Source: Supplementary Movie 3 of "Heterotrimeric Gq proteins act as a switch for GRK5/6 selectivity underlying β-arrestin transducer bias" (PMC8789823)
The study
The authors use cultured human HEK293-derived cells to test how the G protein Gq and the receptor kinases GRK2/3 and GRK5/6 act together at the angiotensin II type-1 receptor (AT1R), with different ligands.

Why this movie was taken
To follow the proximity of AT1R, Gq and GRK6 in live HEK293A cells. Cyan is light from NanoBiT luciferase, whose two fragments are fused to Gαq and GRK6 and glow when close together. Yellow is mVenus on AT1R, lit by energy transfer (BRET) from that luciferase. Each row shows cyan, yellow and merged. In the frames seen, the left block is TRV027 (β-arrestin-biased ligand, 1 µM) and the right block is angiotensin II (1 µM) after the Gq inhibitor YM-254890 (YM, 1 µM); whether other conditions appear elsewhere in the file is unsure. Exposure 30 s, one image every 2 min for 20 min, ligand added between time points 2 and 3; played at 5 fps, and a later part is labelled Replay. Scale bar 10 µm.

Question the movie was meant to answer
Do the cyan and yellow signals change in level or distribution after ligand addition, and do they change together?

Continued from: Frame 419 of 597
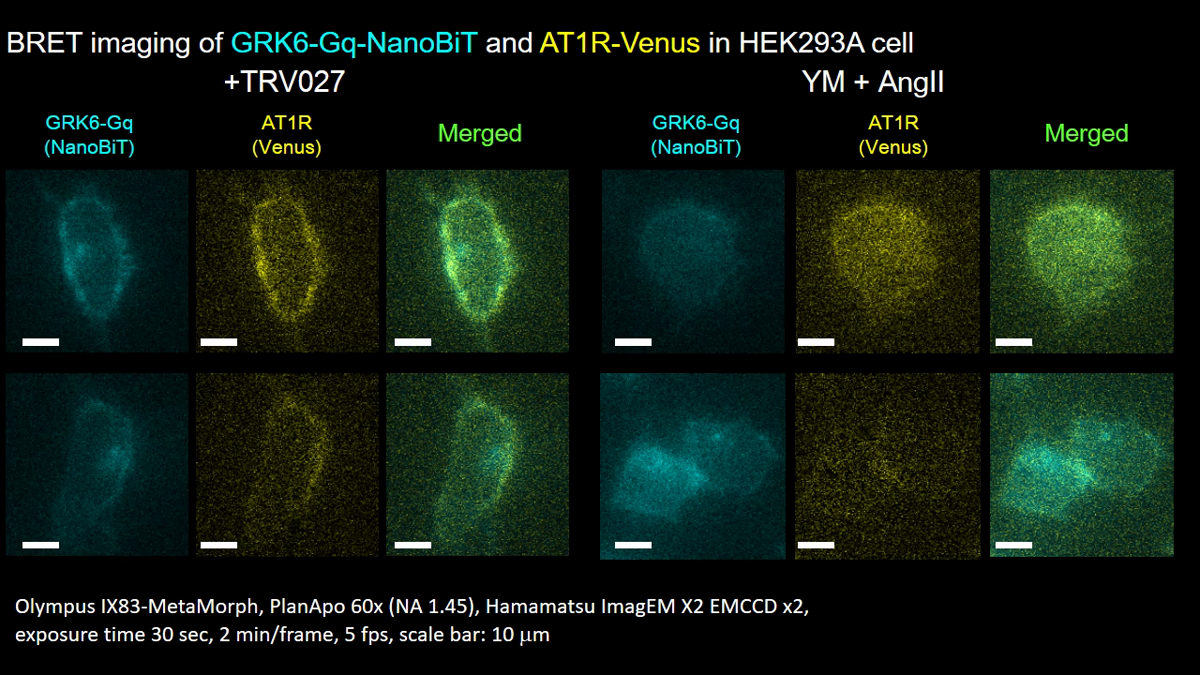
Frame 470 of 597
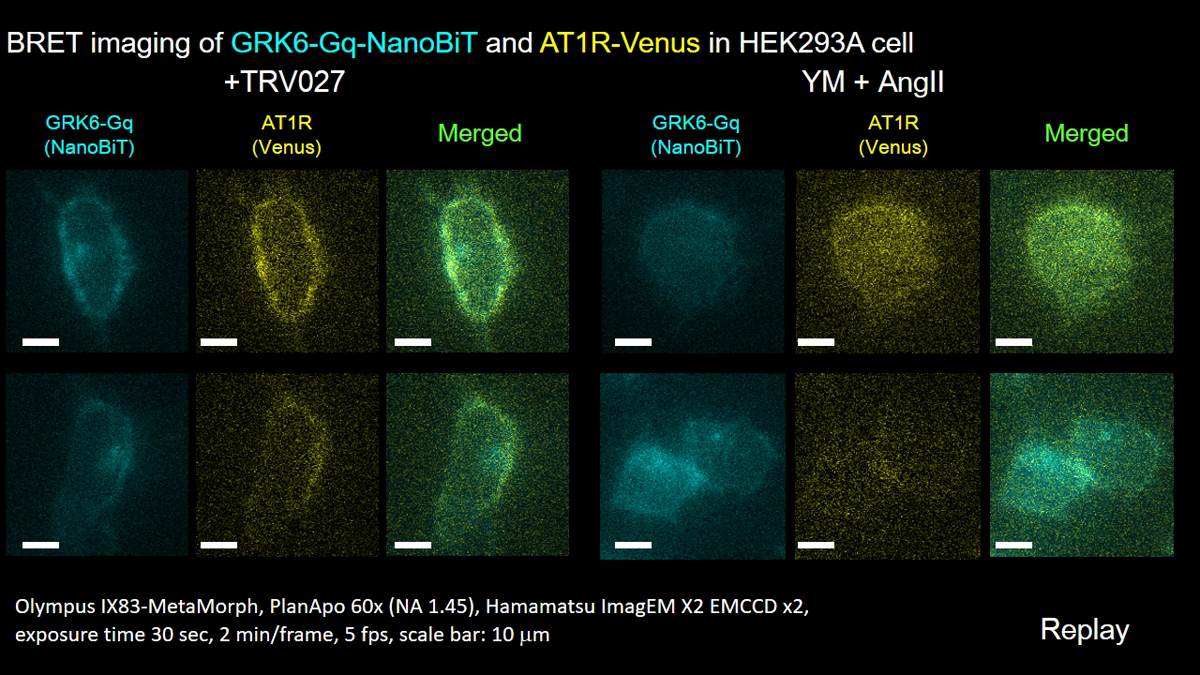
AT1R, Gq and GRK6 do not visibly change their arrangement here. After a blank interval the same first exposure is shown again under a Replay label, so this stillness says nothing about how stable the assembly is.

This first time point precedes ligand, and the matching NanoBiT and Venus rim of the upper TRV027 cell then shows Gq–GRK6 already close to AT1R at rest. That could be genuine preassembly or crowding of overexpressed, membrane-anchored proteins. The receptor-poor inner NanoBiT patches are also present, so ligand did not create them.

YM was given before angiotensin II, yet all three YM cells are still spread here, which argues against YM alone as the cause of their later rounding, although a delayed effect remains possible. Angiotensin II alone rounded no cell earlier in the file, so the combination, with G12/13 active and Gq blocked, is the better guess.

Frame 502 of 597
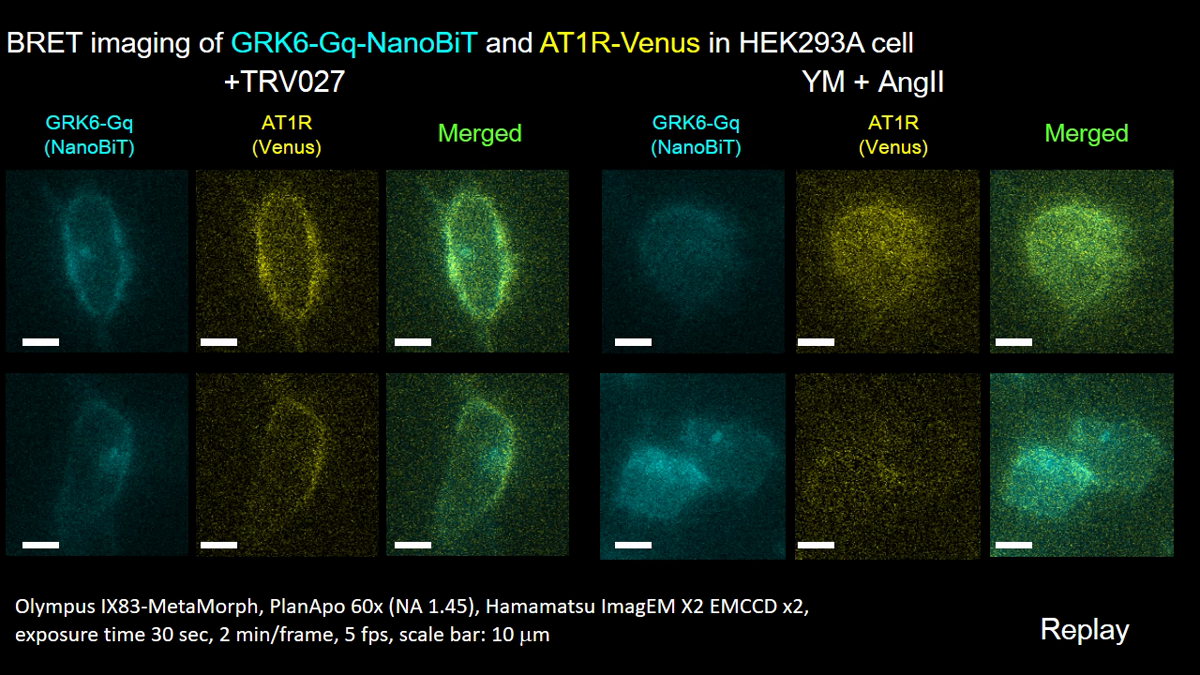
AT1R stays with GRK6–Gq at the surface as the recording moves on from its held exposure, probably by a single 2-minute step to time point 2, still before ligand. If so, any change here is baseline variation and not a response to TRV027 or angiotensin II.

In the upper TRV027 cell, the bumpy rim becomes a smoother oval in both signals. The lower cell's Venus edge becomes thinner and more continuous without clearly brightening. The inner NanoBiT pools of both cells tighten into compact spots with no clear Venus match. Sharpening of separate structures together points mainly to better focus, although ruffling membrane could also smooth the upper rim.

The YM cells stay spread and in contact, so their rounding has not begun. The neighbour's inner NanoBiT spot becomes clearer, while Venus at the contact remains faint. Later flicker of this size in either condition should therefore not be credited to ligand.

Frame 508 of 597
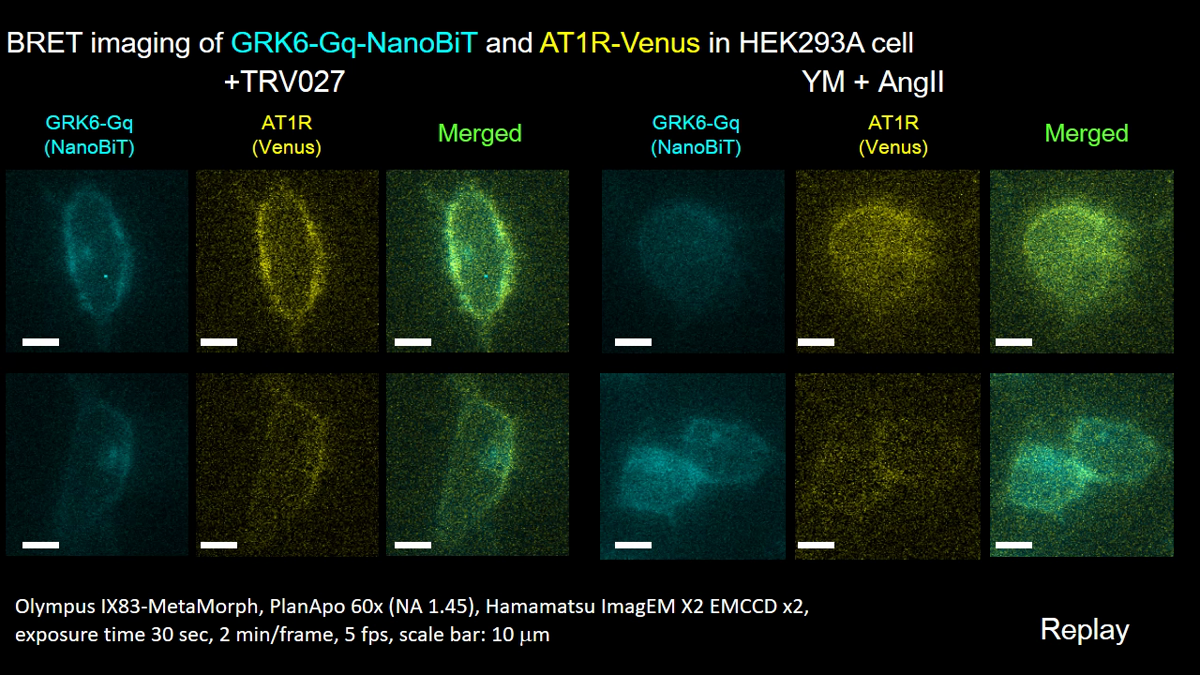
AT1R gains Venus light relative to Gq–GRK6 in the lower YM pair at time point 3, the first exposure after ligand. The cells change in one step that matches my frame 365 note, down to the lone NanoBiT speck, so this is the same exposure replayed and not independent confirmation.

In the YM cells, NanoBiT dims as the lower pair's borders and the upper cell's Venus edge sharpen. Venus at the pair's contact becomes clearer, and it also rises over both cell bodies, by about 15% in total against almost nothing in the pre-ligand step. The ratio therefore jumps by about 30%, and in the upper cell by only 5–10%. Inactive Gαq evidently does not prevent AT1R from coming near GRK6–Gq if this is recruitment. Focus or substrate dilution would not readily raise one signal while lowering the other, but faint Venus leaves background and bleed-through as concerns. The pair remains broadly joined, so marked rounding comes later.

With TRV027, the upper cell keeps its matching rim, no different from the pre-ligand step. The lower cell loses about a seventh of its NanoBiT, more than in that step, while its Venus falls only slightly. That could be an early TRV027 effect or dilution at ligand addition.

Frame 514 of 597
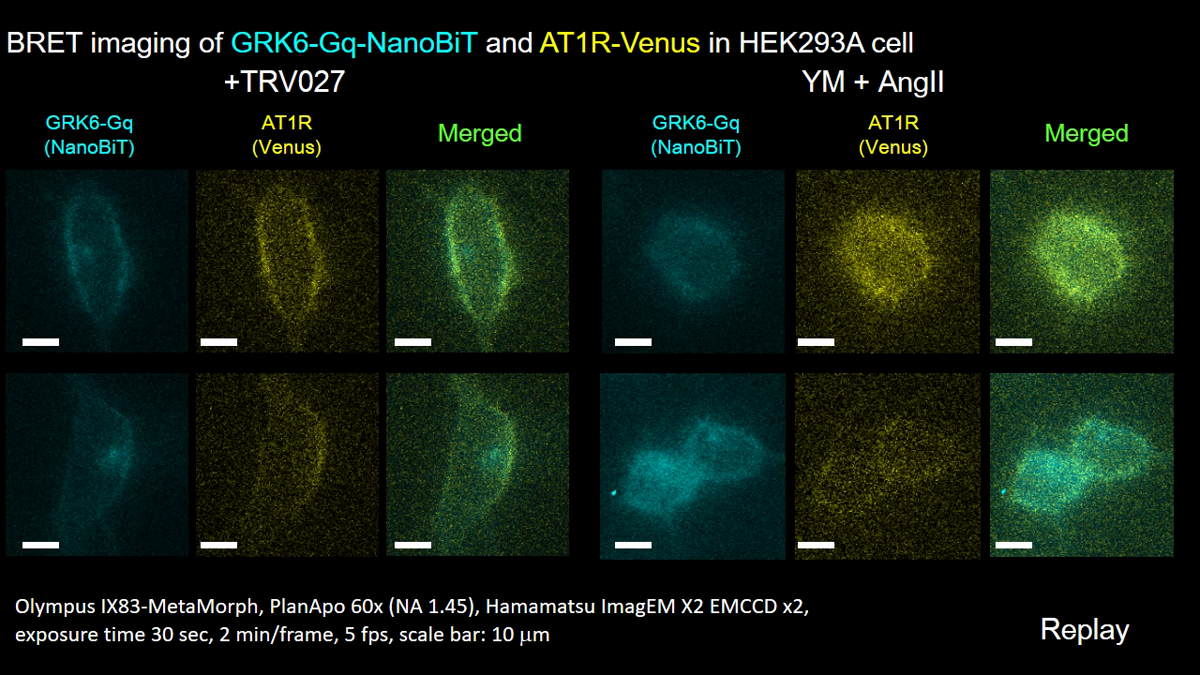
The upper YM-treated cell contracts, carrying AT1R with GRK6–Gq into a smaller footprint. This repeats the exposure described at frame 371, but its place in the replay fixes the timing: the broad sheet becomes a compact, angular cell in one step, time point 3 to 4, so rounding starts within 2–4 minutes of ligand. That onset points to the ligand addition more than to slow YM toxicity or accumulated imaging stress. Fluid addition is an unlikely trigger, since vehicle, TRV027 and angiotensin II cells do not round. G12/13–Rho remains a guess, and it would have to explain why YM is needed. Venus and NanoBiT totals rise together by less than a tenth, so packed membrane or focus remains simpler than recruitment in this step.

The lower pair stays joined but contracts in the same step, by about a tenth, and both its signals rise about 13%. The Venus spot at its contact fades while the rest of both cells gains, leaving total Venus about 30% above its pre-ligand level.

With TRV027, the upper cell loses about a quarter of both signals together, along its rim and in its inner Gq–GRK6 patch. A loss shared by surface and interior fits focus or less Gq–GRK6 proximity overall better than AT1R leaving the complex.

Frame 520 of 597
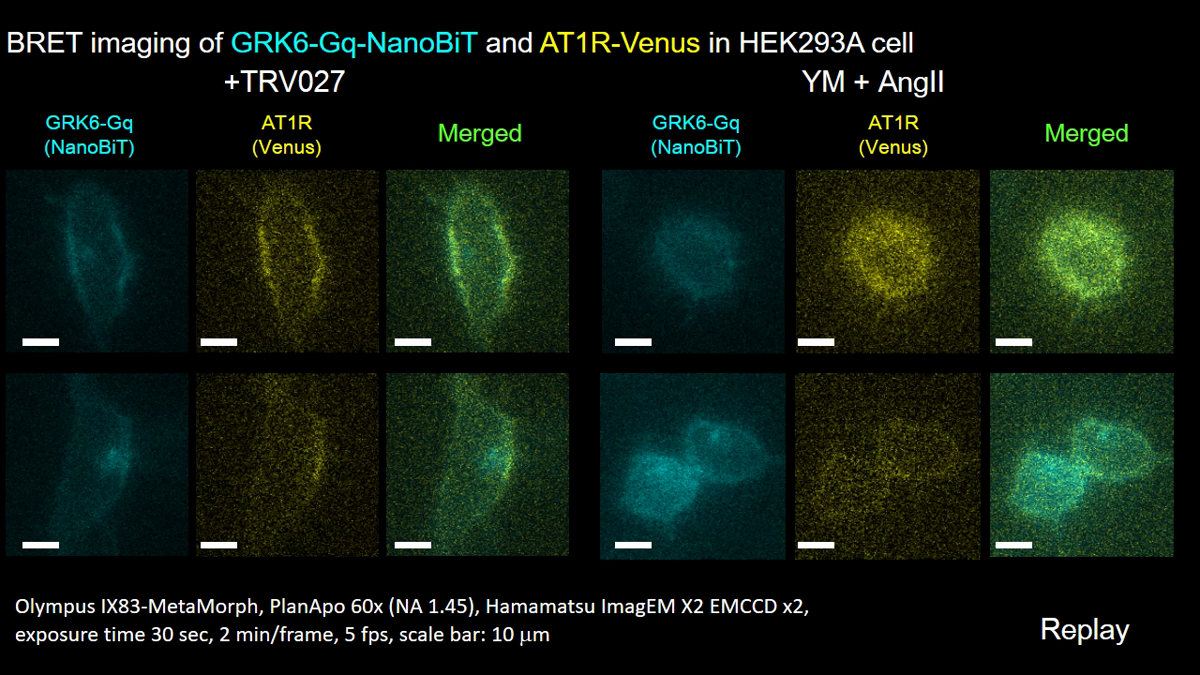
The lower YM-treated pair goes on contracting, with the brighter cell now leading, while the upper cell shrinks only a little more. This repeats the frame 377 exposure and marks time point 5, roughly 4–6 minutes after angiotensin II. The brighter cell compacts and the border between the two shortens, although they remain joined over roughly 10 µm. The dimmer cell had already drawn in over the previous two steps. The strand below the brighter cell, first visible right after ligand, and a fainter one below the upper cell resemble the retraction fibres that adherent cells leave when they pull in their edges. That fits actomyosin contraction, with G12/13–Rho still a guess.

AT1R stays with GRK6–Gq in the upper cell's surface, where Venus forms a ring around a dimmer centre without a further rise. In the pair, Venus holds at about a third above its pre-ligand total while NanoBiT is near its own, and the neighbour gains a thin rim in both signals.

With TRV027, the upper cell stays about a quarter dimmer than before in both signals. Its Venus flanks recover slightly but NanoBiT does not, so the drop one step earlier was not a passing fluctuation.

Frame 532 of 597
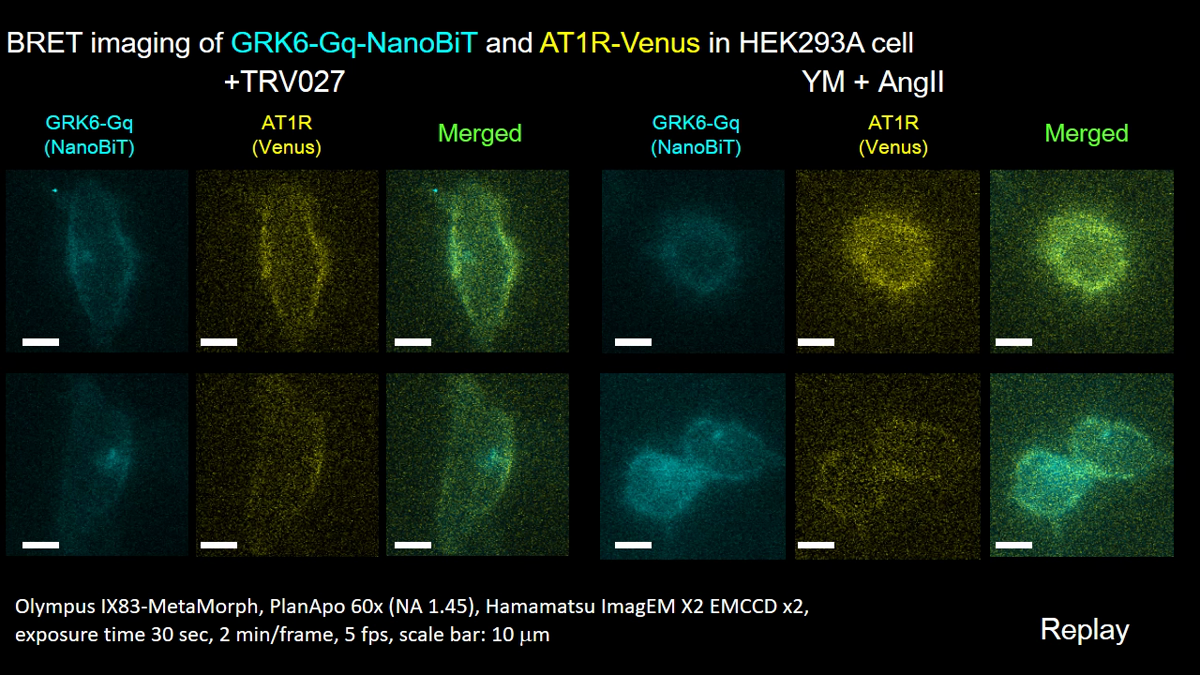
The YM-treated cells have finished their fast contraction and now mostly hold their new shape. This replays the stretch ending at frame 389, time points 5 to 7, up to about 8–10 minutes after angiotensin II. The upper cell's footprint shrinks little further, though its centre hollows in both signals, and the lower pair stays joined. An early burst followed by a near plateau fits a triggered contraction better than steadily accumulating stress.

The brighter cell of the pair gains a faint Venus outline while its NanoBiT still fills the body. Simple bleed-through would follow the NanoBiT, so AT1R is probably near only the surface share of its Gq–GRK6. The neighbour's Venus rim sharpens and then partly fades, but the pair's total Venus has now stayed about a third above its pre-ligand level for several exposures with NanoBiT nearly unchanged. That is the clearest sign in these cells of AT1R coming nearer to Gq–GRK6.

With TRV027, the upper flanks stay dim in both signals and the lower cell's Venus edge weakens, while the inner Gq–GRK6 patches persist. Angiotensin II alone, shown earlier, lowered both signals together and gave no lasting rise in their ratio. So the sustained relative gain is seen only with YM, and active Gq is not needed for it.

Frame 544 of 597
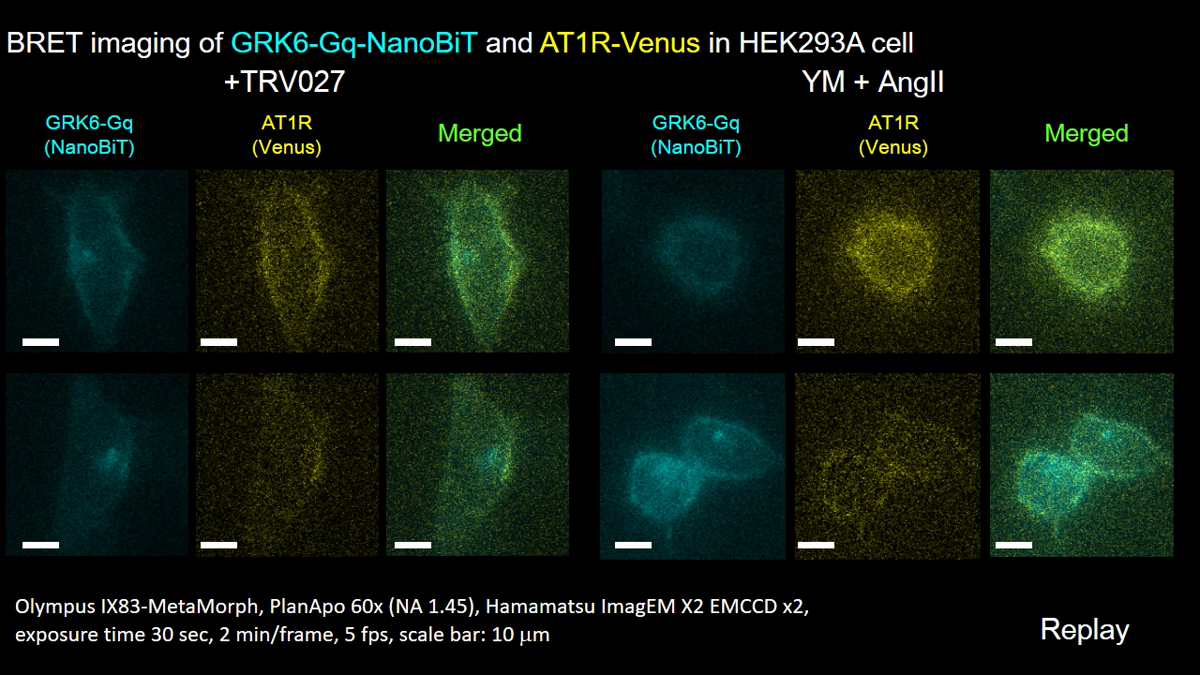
The contracted YM cells keep adjusting their cortex without contracting much further, while AT1R, Gq and GRK6 stay together at the surface. This replays the frame 401 stretch, time points 8 and 9, about 12–14 minutes after angiotensin II. The upper cell's Venus ring stays similar in size but gains corners in the last step, perhaps where remaining attachments hold the edge against cortical tension.

In the lower pair, the junction and trailing strand persist. The brighter cell's NanoBiT changes from filling the body to edging it, and its faint Venus lies along part of the same edge, so much of the earlier body signal was probably out-of-focus membrane. That weakens my bleed-through argument at frame 532; the neighbour's inner spot, bright in NanoBiT but lacking Venus, is better evidence. Both pair signals ease slightly together, which keeps the relative Venus gain.

With TRV027, the upper cell's Venus flanks dim over both steps while NanoBiT falls less. AT1R could be separating from Gq–GRK6, and the first pass showed no recovery of this Venus by frame 413. The change is only about a tenth and Venus is noisy, so it remains a hint.

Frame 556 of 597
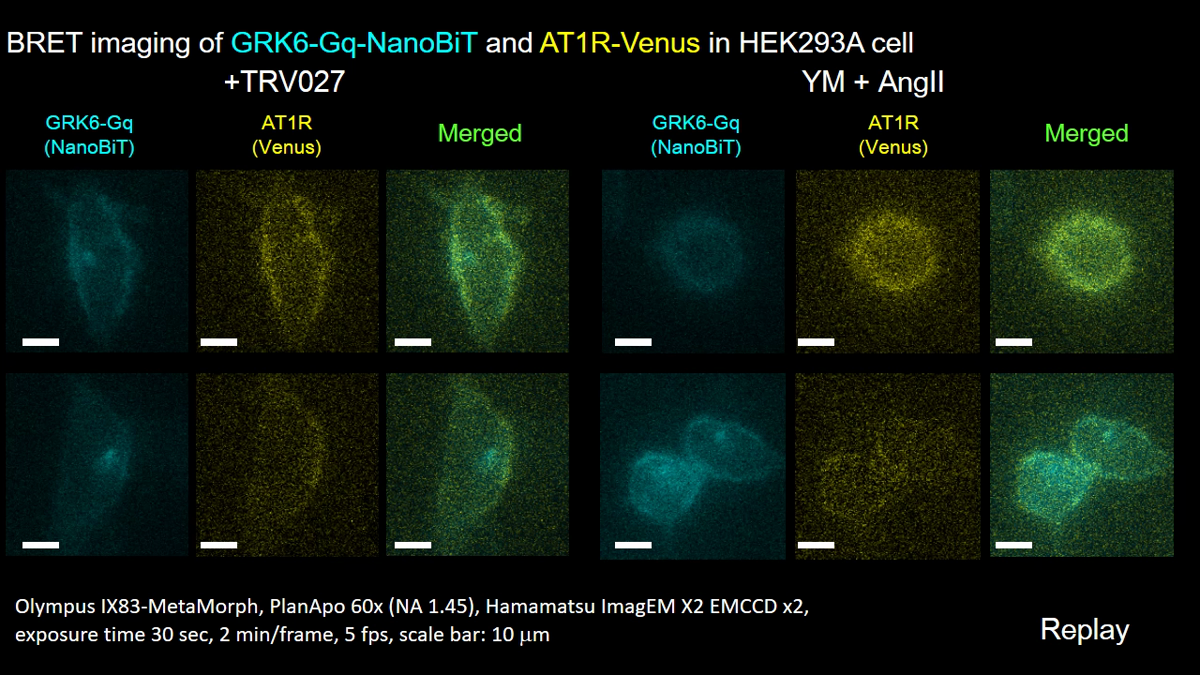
The upper YM cell's cortex evens out in time points 10 and 11, ending the series about 16–18 minutes after angiotensin II. This replays the frame 413 stretch. The cell stays angular through the first step, then loses most of its corners in the second with little change in size, perhaps because its last edge attachments let go and cortical tension rounds it. AT1R stays with GRK6–Gq around this ring as both signals ease together. In the lower pair, the brighter cell rounds a little more, its trailing strand fades without vanishing, and the junction holds. Its NanoBiT fills the body again without a Venus rise, which supports focus over movement of Gq–GRK6.

With TRV027, both cells stay spread. The upper cell's Venus flanks stay at their lowest level while NanoBiT is steady, and the lower cell's Venus edge partly returns. Whole-cell ratios end close to their pre-ligand values, so any separation of AT1R from Gq–GRK6 is slight.

The endpoint shows no sustained rise of both signals in either condition. Relative to NanoBiT, however, Venus ends about 15–20% higher in the upper YM cell and about 40% higher in the pair than before ligand. Neither TRV027 nor angiotensin II alone gives that, and vehicle cells drift by only about 5%.

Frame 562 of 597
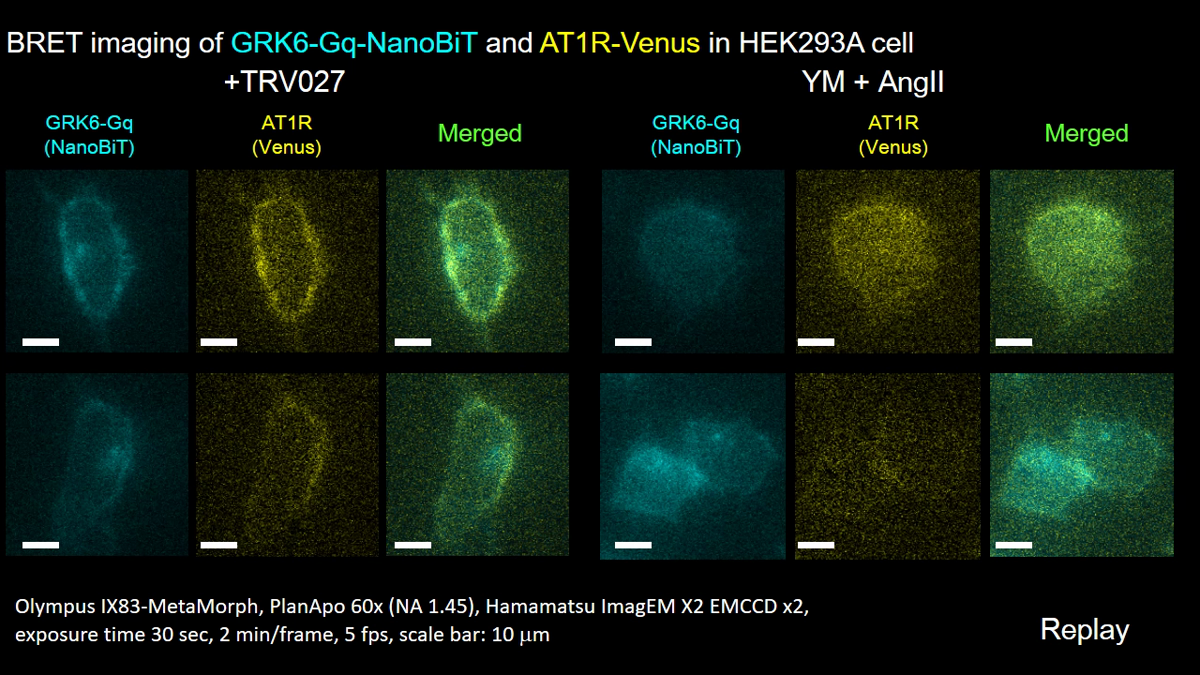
AT1R, Gq and GRK6 have not re-formed their early arrangement. All the cells revert together to the shapes of frame 419, so the replay has looped to time point 1, before ligand. Read from here to the endpoint, the order is rounding under YM plus angiotensin II and no rounding with TRV027.

The upper YM cell starts as a sheet about 28 µm across and ends as a ring near 25 µm. Its total NanoBiT falls by about 30% but its Venus by only about 20%, so each unit of Gq–GRK6 light is accompanied by more AT1R light at the end. The lower pair shows this more strongly: Venus is about a fifth higher at the end while NanoBiT is about a tenth lower. Both fit AT1R coming nearer to the Gq–GRK6 that remains, though a changed view of a rounded cell could contribute. At the pair's early contact, NanoBiT and Venus are both enriched, consistent with closely packed membranes.

In the upper TRV027 cell, both rim signals are about a quarter stronger before ligand than at the end, while the inner Gq–GRK6 patch is present at both times. The three-way proximity at its surface therefore predates TRV027, and the ligand does not visibly increase it.

